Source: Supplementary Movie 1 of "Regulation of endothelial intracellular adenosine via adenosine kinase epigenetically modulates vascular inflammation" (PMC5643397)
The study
The authors ask whether adenosine kinase (ADK), an enzyme that clears adenosine inside cells, matters in the endothelial cells lining blood vessels during inflammation. They compare mice lacking ADK only in endothelium with littermate controls, with or without an injection of the inflammatory cytokine TNF-α.

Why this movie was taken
It is the control mouse (ADK WT: floxed Adk, no Cre) without TNF-α, one of four conditions filmed. The cremaster muscle of an anaesthetised male mouse, 8–12 weeks old, was exteriorised, spread over a cover glass and superfused with warmed (35 °C) buffer. Postcapillary venules were filmed by intravital microscopy with a 40× saline immersion objective (NA 0.75). Single greyscale panel; no fluorescent marker is described. No clock, scale bar or label is seen in the two frames checked; frame interval and total duration are not stated. The authors count a leukocyte as adherent if it stays for longer than 30 s.

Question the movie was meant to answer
How, if at all, do leukocytes interact with the venule wall in a control mouse not given TNF-α?

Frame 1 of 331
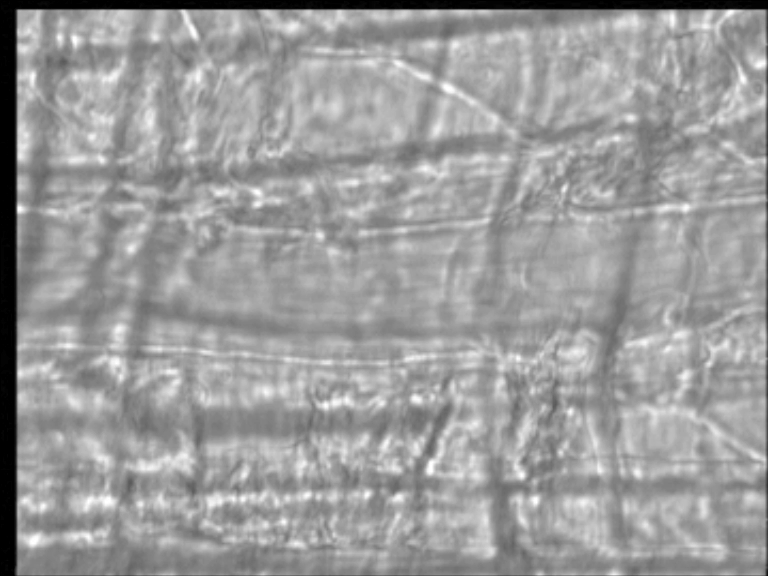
A postcapillary venule crosses the cremaster muscle here, draining blood from the capillaries. Its endothelium forms the two thin, bright, roughly parallel borders, where refraction gives the contrast in this unlabelled tissue. Between them, red cells are probably moving too fast to resolve, since the lumen looks smooth with faint streaks along the vessel axis. Muscle fibres and connective tissue overlie and surround the vessel, and their shadows cross the lumen.

In venules generally, endothelial P- and E-selectin catch passing leukocytes and let them roll; chemokines then activate leukocyte integrins, which bind ICAM-1 and VCAM-1 and arrest the cell. TNF-α strengthens this by inducing E-selectin and the integrin ligands. Endothelial ADK phosphorylates adenosine to AMP, so losing it should raise adenosine, which in other work often restrains this activation. This mouse keeps ADK and received no TNF-α, so the movie sets the baseline, although surgical exposure of the muscle can itself provoke some rolling.

At this moment the wall carries no obvious row of attached leukocytes. A few faint curved outlines within the lumen and small rounded shapes near the borders could be leukocytes, endothelial features or overlying tissue. One still frame cannot separate rolling from adhesion; only movement, or staying in place beyond 30 s, will do so.

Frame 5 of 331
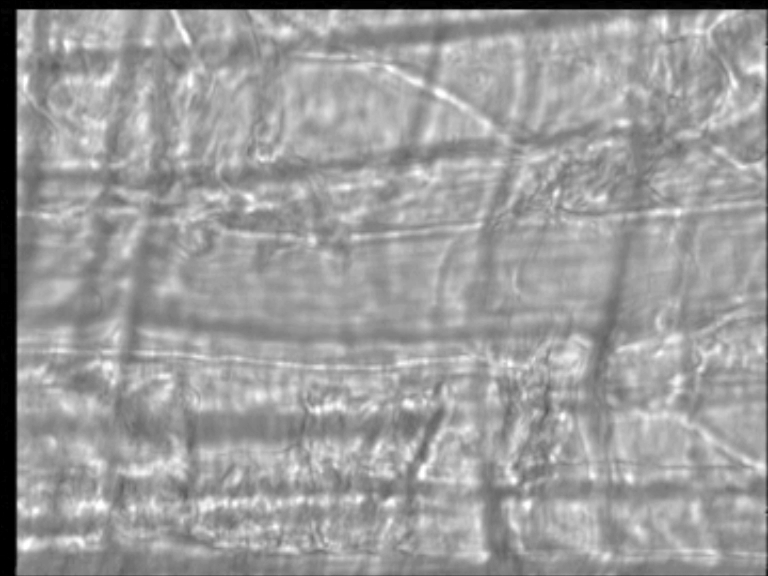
The endothelium already seems to be slowing a few leukocytes at the upstream end of this segment. Two small bright bodies just inside the upper wall, and one in the pale margin inside the lower wall, all advance the same way, toward the end with the large fixed body, by about a fifth to a third of a cell width more than the tissue shifts. Free-flowing cells should have gone, so these are probably leukocytes rolling on selectin bonds, although so short an advance is only suggestive. A larger rounded body under the irregular stretch of the upper wall does not move measurably.

Both walls, the muscle fibres and the connective tissue shift together, probably with a breath, and the vessel keeps its calibre. The faint axial streaks change from frame to frame, which fits red cells sweeping past too fast to resolve. The curved outlines across the lumen and the large body at the lower wall keep their places relative to the endothelium, so they are more likely fixed endothelial, perivascular or overlying structures. A few frames cannot test the 30 s criterion for adhesion.

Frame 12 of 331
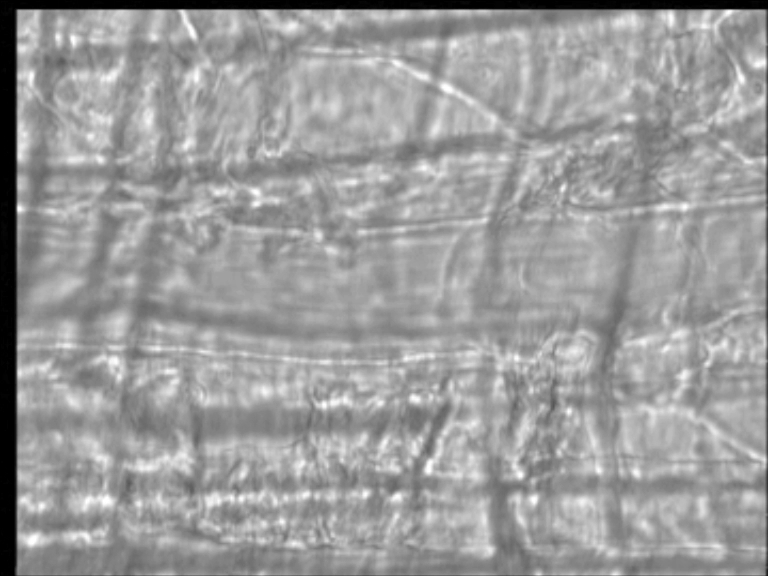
The endothelium is letting leukocytes roll at the upstream end of the segment. The three small bodies advance again in the same direction: the two just inside the upper wall by about two thirds and one and a half cell widths, and the one in the pale margin of the lower wall by about two thirds. That is roughly a tenth to a fifth of a cell width per frame, beyond the tissue drift, while the streaks of the blood still change too fast to follow. Such a difference in speed fits selectin bonds that form at the front of a cell and break at its rear. The leading upper cell is now coming up to the larger body under the irregular wall, which keeps its place and could be a held leukocyte or a wall structure.

Both walls and the surrounding muscle drift together and the venule keeps its calibre, which points to movement of the whole preparation. The curved outlines in mid-lumen and the large body at the lower wall travel with the tissue, as fixed structures would. Overlying shadows partly hide the upstream end, so these cells are easy to miss.

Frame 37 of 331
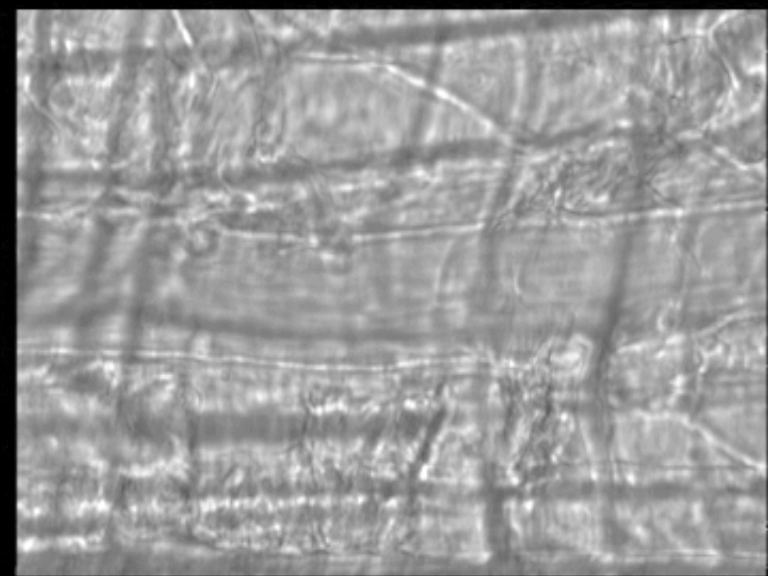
The venule supports several rolling leukocytes at once, and they move unevenly. The cell in the pale margin of the lower wall covers about two of its own widths; it creeps at first, then takes most of that distance in a quick step near the end, leaving it as the distinct bright body beside the stream. It is the cell that was already moving along this wall, not a new arrival. Stepwise progress of this kind fits selectin bonds, which can fail together and reform a little farther on.

Inside the upper wall, the leading cell slips past the larger body under the irregular stretch and out over the lumen, advancing about three cell widths, and the second follows by two to three, again with a quick step after a slow stretch. Both go toward the end with the large fixed body, which gives the direction of flow. The larger body they pass has hardly moved. It could be a much more firmly held leukocyte or part of the wall.

The curved outlines and the large body keep their places, calibre is unchanged, and no row of adherent cells has built up.

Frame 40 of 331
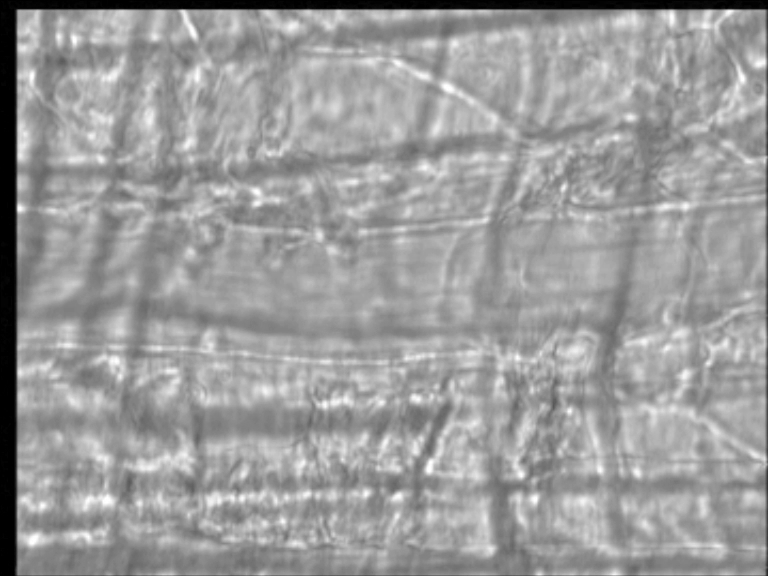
The endothelium slows the lower-wall leukocyte after its quick step: the cell shifts along the wall by only about a seventh of its own width beyond the tissue drift. Having just rolled into this place, it is very unlikely to be a fixed wall structure coming into focus. It is probably rolling slowly between steps on a fresh set of selectin bonds, and integrin-mediated arrest cannot be read from so few frames.

The two cells from the upper wall creep on by similar small amounts, the leader over open lumen and the follower close beside the larger body under the irregular wall. The larger body itself keeps its place. Another pale body begins to show at the upstream edge inside the upper wall, probably the next leukocyte to arrive. Calibre and axial streaming look unchanged, and the cells present are spread out rather than gathered.

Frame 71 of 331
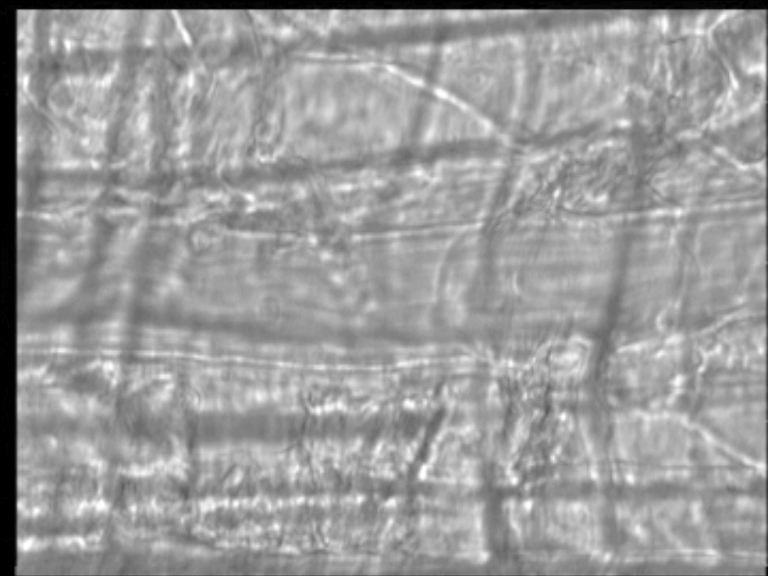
The lower-wall leukocyte rolls on rather than letting go. It changes from a bright body to a faint ring, so it no longer stands out from the pale margin, but the outline advances about four of its own widths along the wall, in line with its earlier track. The change of form is probably focus or rotation, and the cell stays in contact.

The two cells from the upper wall also move on over the lumen, where they must be on the near or far wall and are seen face-on. The follower skips ahead at roughly a third of a cell width per frame, catches the leader, and the two then travel side by side across the vessel. The skip suggests a stretch where few selectin bonds hold. A further bright cell advances about two widths inside the upper wall upstream, and a faint dark ring near the lower margin of the stream becomes traceable by the end.

So at least five leukocytes are rolling at once, at typically a tenth of a cell width per frame. The larger body under the irregular wall has shifted downstream by about half a width, so it may be a cell creeping very slowly. Calibre is unchanged and no row of arrested cells has formed.

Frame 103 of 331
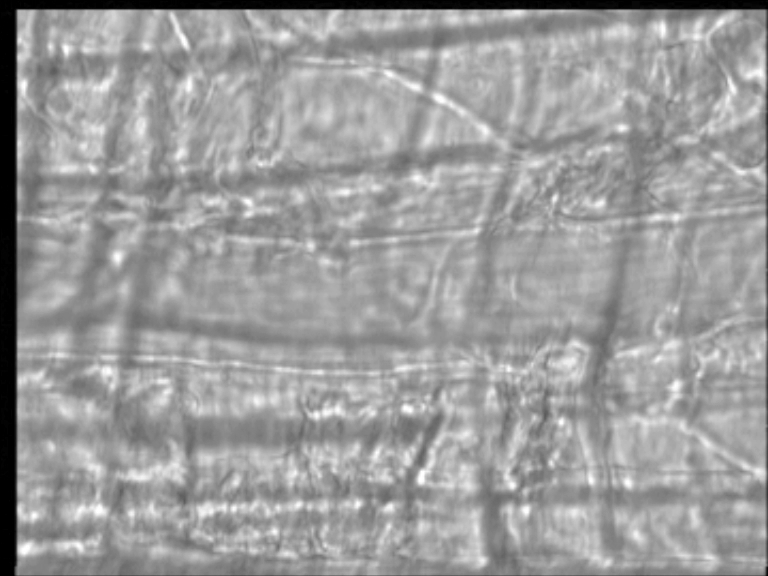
The venule carries a small convoy of rolling leukocytes toward the large fixed body at the lower wall. The ring-like cell near the lower margin of the stream advances about four of its own widths in fairly even steps, then comes so close behind the side-by-side pair that its outline can no longer be separated. The pair itself moves two to three widths and reaches the long curved outline, and the lower-wall cell covers about five. All of this exceeds the tissue drift and is far slower than the blood, whose streaks still cannot be resolved as single cells, so selectin-mediated rolling is the best explanation.

The bright spot at the upstream end is also moving: it advances about two widths, but slowly, near a fifteenth of a width per frame. The endothelium there seems to brake cells more than it does farther downstream. The larger body under the irregular wall edges on by a small fraction of its width and is passed by the others.

Cells are therefore slowed without being retained. Calibre is unchanged, and no arrested cells have accumulated along either wall.

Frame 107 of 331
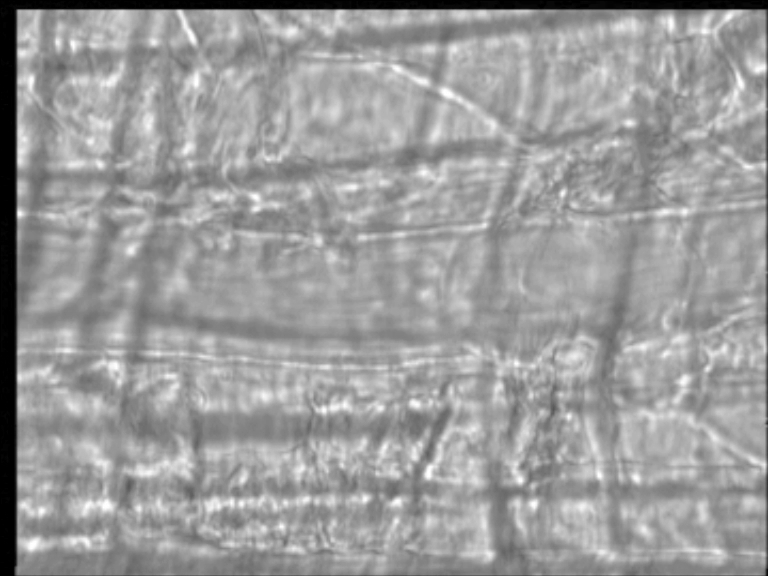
The endothelium keeps its leukocytes rolling, though these few frames allow only small advances. The side-by-side pair beside the long curved outline and the bright upstream cell each move downstream by a fifth to a third of a cell width beyond the tissue drift, and the lower-wall cell by about two thirds. Brightness of the pair varies as the muscle shifts, which is a focus change, but their positions continue the runs already under way. They are therefore rolling cells seen face-on on the near or far wall, not wall features coming into view.

The upstream cell is still slow, and no cell stays in place long enough to suggest firm arrest. The curved outline fades and the whole preparation drifts together while calibre holds, so the drift says nothing about vessel tone.

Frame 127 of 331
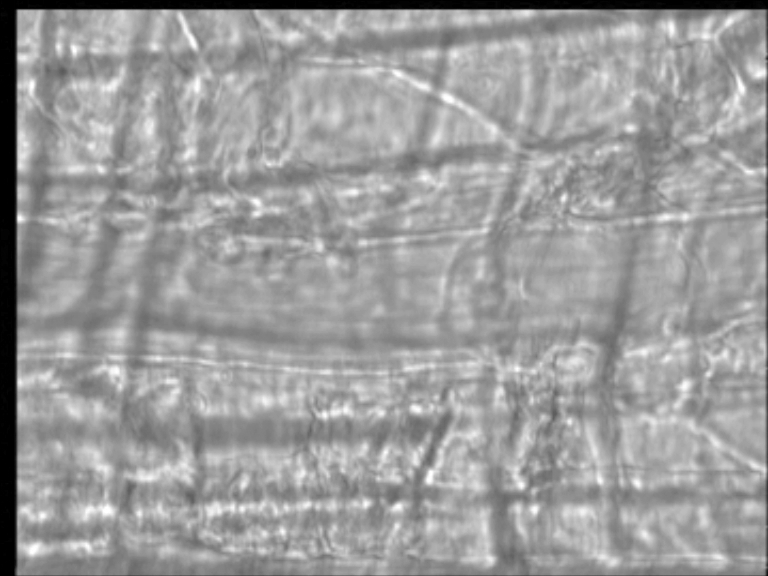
The endothelium loses its tight hold on the upstream leukocyte, which skips ahead and then slows again. This bright cell covers about five of its own widths, most of it at roughly a quarter of a width per frame, passes beneath the larger body under the irregular upper wall and settles back to ordinary rolling. An earlier cell skipped over the same stretch, so the endothelium there may offer fewer selectin bonds or meet higher shear.

A faster cell appears beyond the long curved outline. It travels at about half a cell width per frame, then brakes to about a tenth over the following frames and becomes a pale ring. This looks like capture: a cell moving quickly near the wall gains bonds and begins to roll, although a cell already skipping along the wall would look similar.

The side-by-side pair moves about two widths and crosses the curved outline, which stays put as a fixed structure, and the lower-wall cell moves one to two. Another bright cell enters slowly at the upstream edge. Calibre holds and no arrested cells accumulate.

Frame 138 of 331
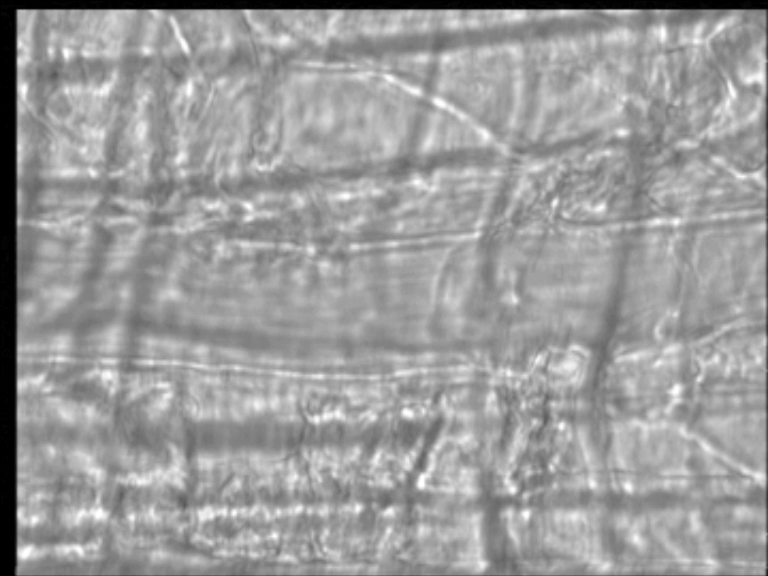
The endothelium is rolling a pair of leukocytes past a fixed feature in mid-lumen. The two cells, side by side across the vessel, advance a little over one of their own widths, and by the end they lie over the small fixed arc downstream of the long curved outline. That is why a thin arc seems to become a compact bright body: moving cells arrive on top of a structure that stays. They are therefore not held there, and their pace of about a tenth of a cell width per frame is ordinary for this wall.

The cell that skipped past the irregular upper wall has slowed and advances a little over one width. The lower-wall cell moves nearly one width toward the large fixed body. The pale ring that braked earlier rolls on near the upper wall toward the downstream end, and a bright cell creeps in at the upstream edge. The larger body under the irregular wall barely moves.

The muscle shifts at the end, probably with a breath, but calibre and axial streaming hold. No row of arrested cells forms, so rolling rather than arrest is what this wall supports without TNF-α.

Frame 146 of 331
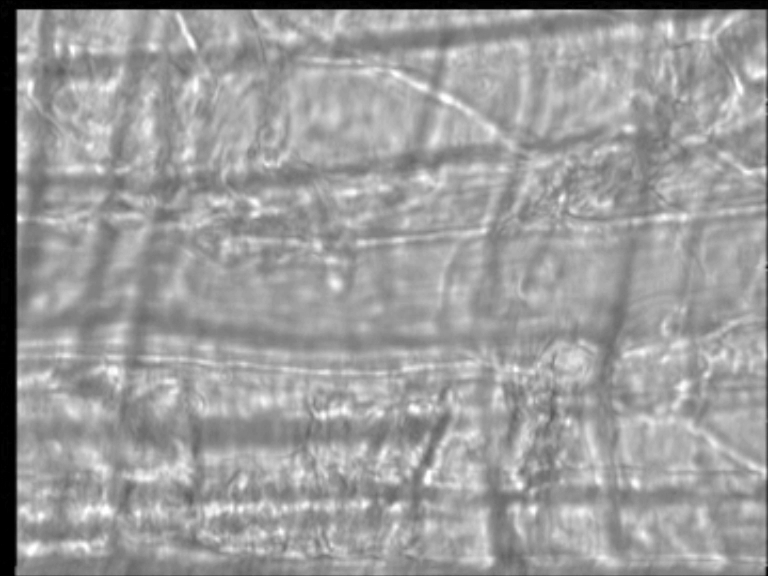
The endothelium lets the mid-lumen pair roll on beyond the fixed arc. Each cell advances by about three quarters to one of its own widths, and the one nearer the upper wall now shows as a pale oval ring of leukocyte size. The edge that appears to stay next to the long curved outline belongs to the fixed arc, while the cells themselves move away from it. The change from bright body to ring is probably a slight focus change as the cell rolls over the curved near or far wall.

The bright body standing inside the upper wall is the cell that skipped past the irregular stretch earlier. It advances about one width along the vessel and sits slightly deeper in the lumen, as a cell rolling around a curved endothelium would. The lower-wall cell reaches the large fixed body, and the faint ring beyond leaves at the downstream end. Calibre holds, and the cells keep moving without gathering.

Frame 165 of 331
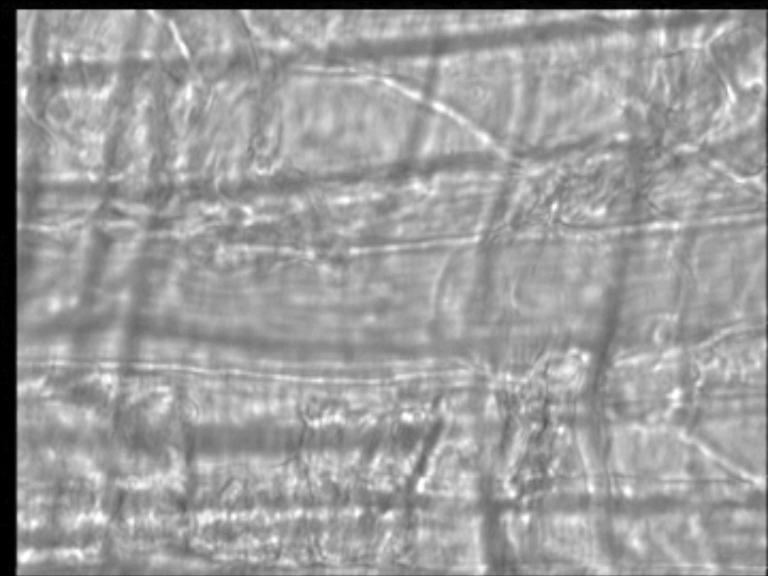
The venule continues to roll the leukocyte that stood inside the upper wall. Its brightness falls, but one unbroken path carries it almost two of its own widths toward the long curved outline. The dimming is thus a focus effect, and a second cell or a release is not needed to explain it. At about a tenth of a width per frame it fits steady selectin bonding.

The mid-lumen pair separates from the fixed arc and moves on by about one and a half and two widths, so the arc that remains at the end is the wall feature, and the blurred bright body farther along is the pair nearing an overlying shadow. The lower-wall cell passes along the edge of the large fixed body. A bright cell at the upstream end creeps by less than one width, slower than the rest. The larger body under the irregular wall continues to edge on very slowly.

Calibre holds and no arrested cells accumulate.

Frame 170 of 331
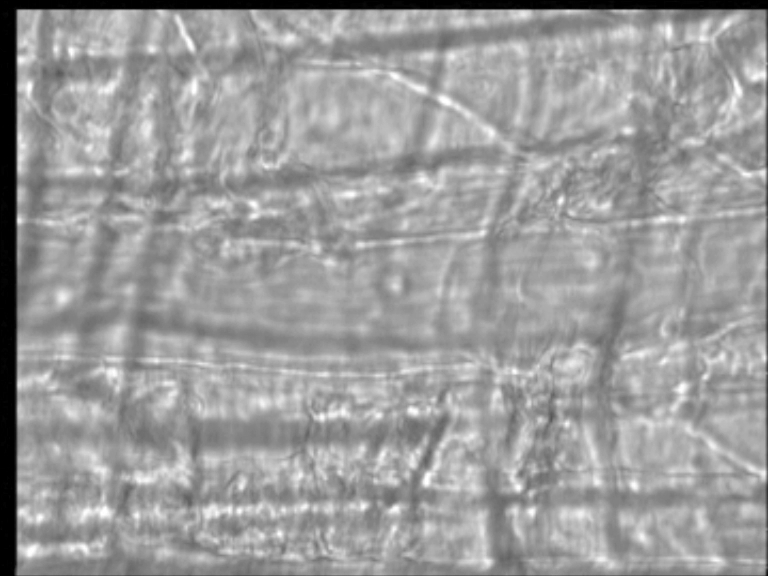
The endothelium keeps the leukocyte upstream of the long curved outline rolling slowly. It sharpens into a compact bright body with a darker rim, probably through focus, and moves toward the outline by about two fifths of its own width beyond the tissue drift. It is the same cell that has come along the upper wall, so it was already rolling before it sharpened.

Farther along, beyond the fixed arc, the pair is now staggered. The cell nearer the upper wall moves only a fraction of a width, while its partner advances about one width toward the overlying shadow and takes the lead. What looks like one body shifting across the vessel is these two cells changing order, which suggests that each is held by its own changing set of bonds. At the upstream end a bright cell hardly advances. Calibre holds, and no cells gather along either wall.

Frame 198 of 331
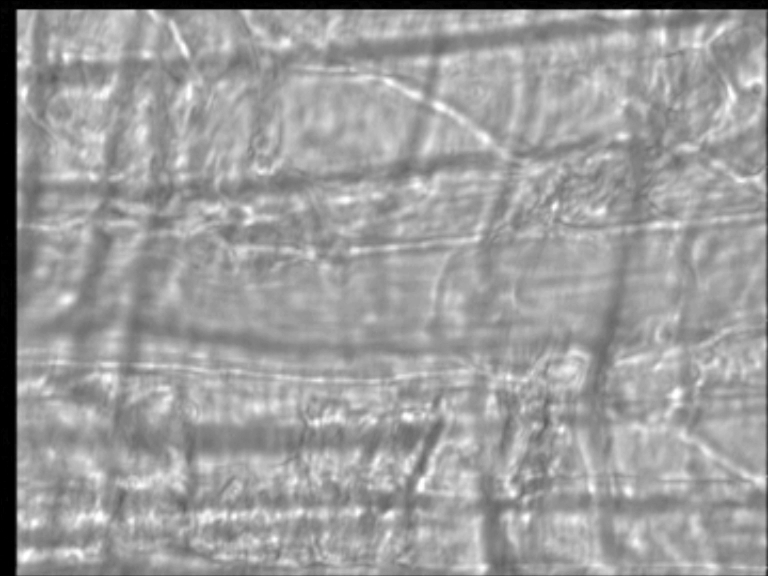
The endothelium gives an especially clear view of leukocyte rolling here. The compact cell creeps toward the large fixed body, crosses the long curved outline and covers a little over three of its own widths, becoming fainter but still traceable at the end. The muscle stays nearly still during most of this run, so a focus change explains it poorly. In this preparation, surgical exposure brings P-selectin to the endothelial surface, and a P-selectin antibody abolishes the rolling (PMC4396399), so selectin bonds breaking at the rear as new ones form ahead are the likely brake.

The former pair rolls on past the overlying shadow near the upper wall: one cell advances about two widths, and the other makes a quick step and moves about four, overtaking it. The lower-wall cell leaves the large body behind. By contrast, the bright cell at the upstream end moves by only about two fifths of a width. It is creeping rather than fixed, since it came in from the upstream edge, and a fainter cell follows it in near the upper wall. Calibre holds, and the moving cells do not accumulate.

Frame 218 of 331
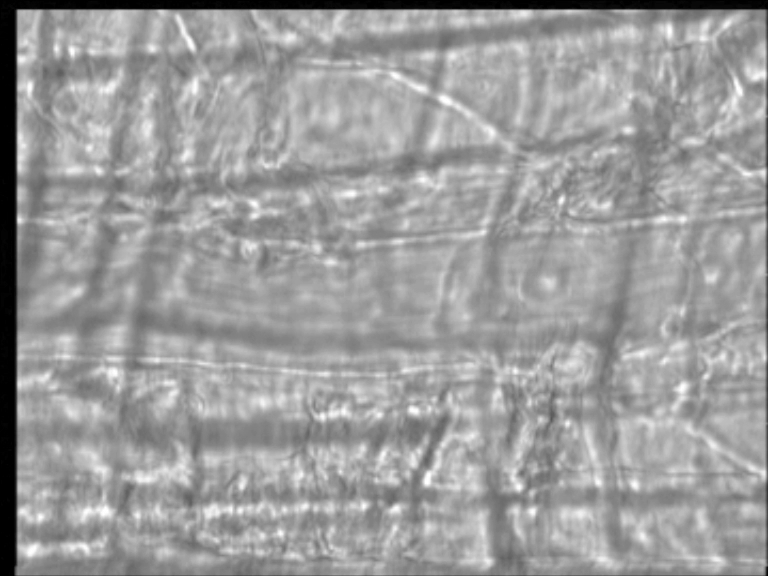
The endothelium appears to hold one leukocyte almost in place just inside the irregular upper wall, on the side of the long curved outline away from the large fixed body. This is the larger rounded body present since the start; it now shows more distinctly and moves along the wall by less than a fifth of its width. It has crept downstream by nearly two widths in all, so it is not a fixed wall structure. Very slow rolling or crawling with help from integrins would fit, but nothing here reports the bonds.

In mid-lumen, the cell that crossed the curved outline becomes a ring with a bright centre and advances about two widths, passing over the fixed arc. It is rolling at about a tenth of a width per frame. Near the downstream end the two leading cells move on by about one width each, while the small ring near the lower margin stays fixed.

The bright cell at the upstream end dims and edges on by a fraction of its width, and the fainter one near the upper wall comes up beside it. Calibre holds; several cells are in view, but none has built into a row.

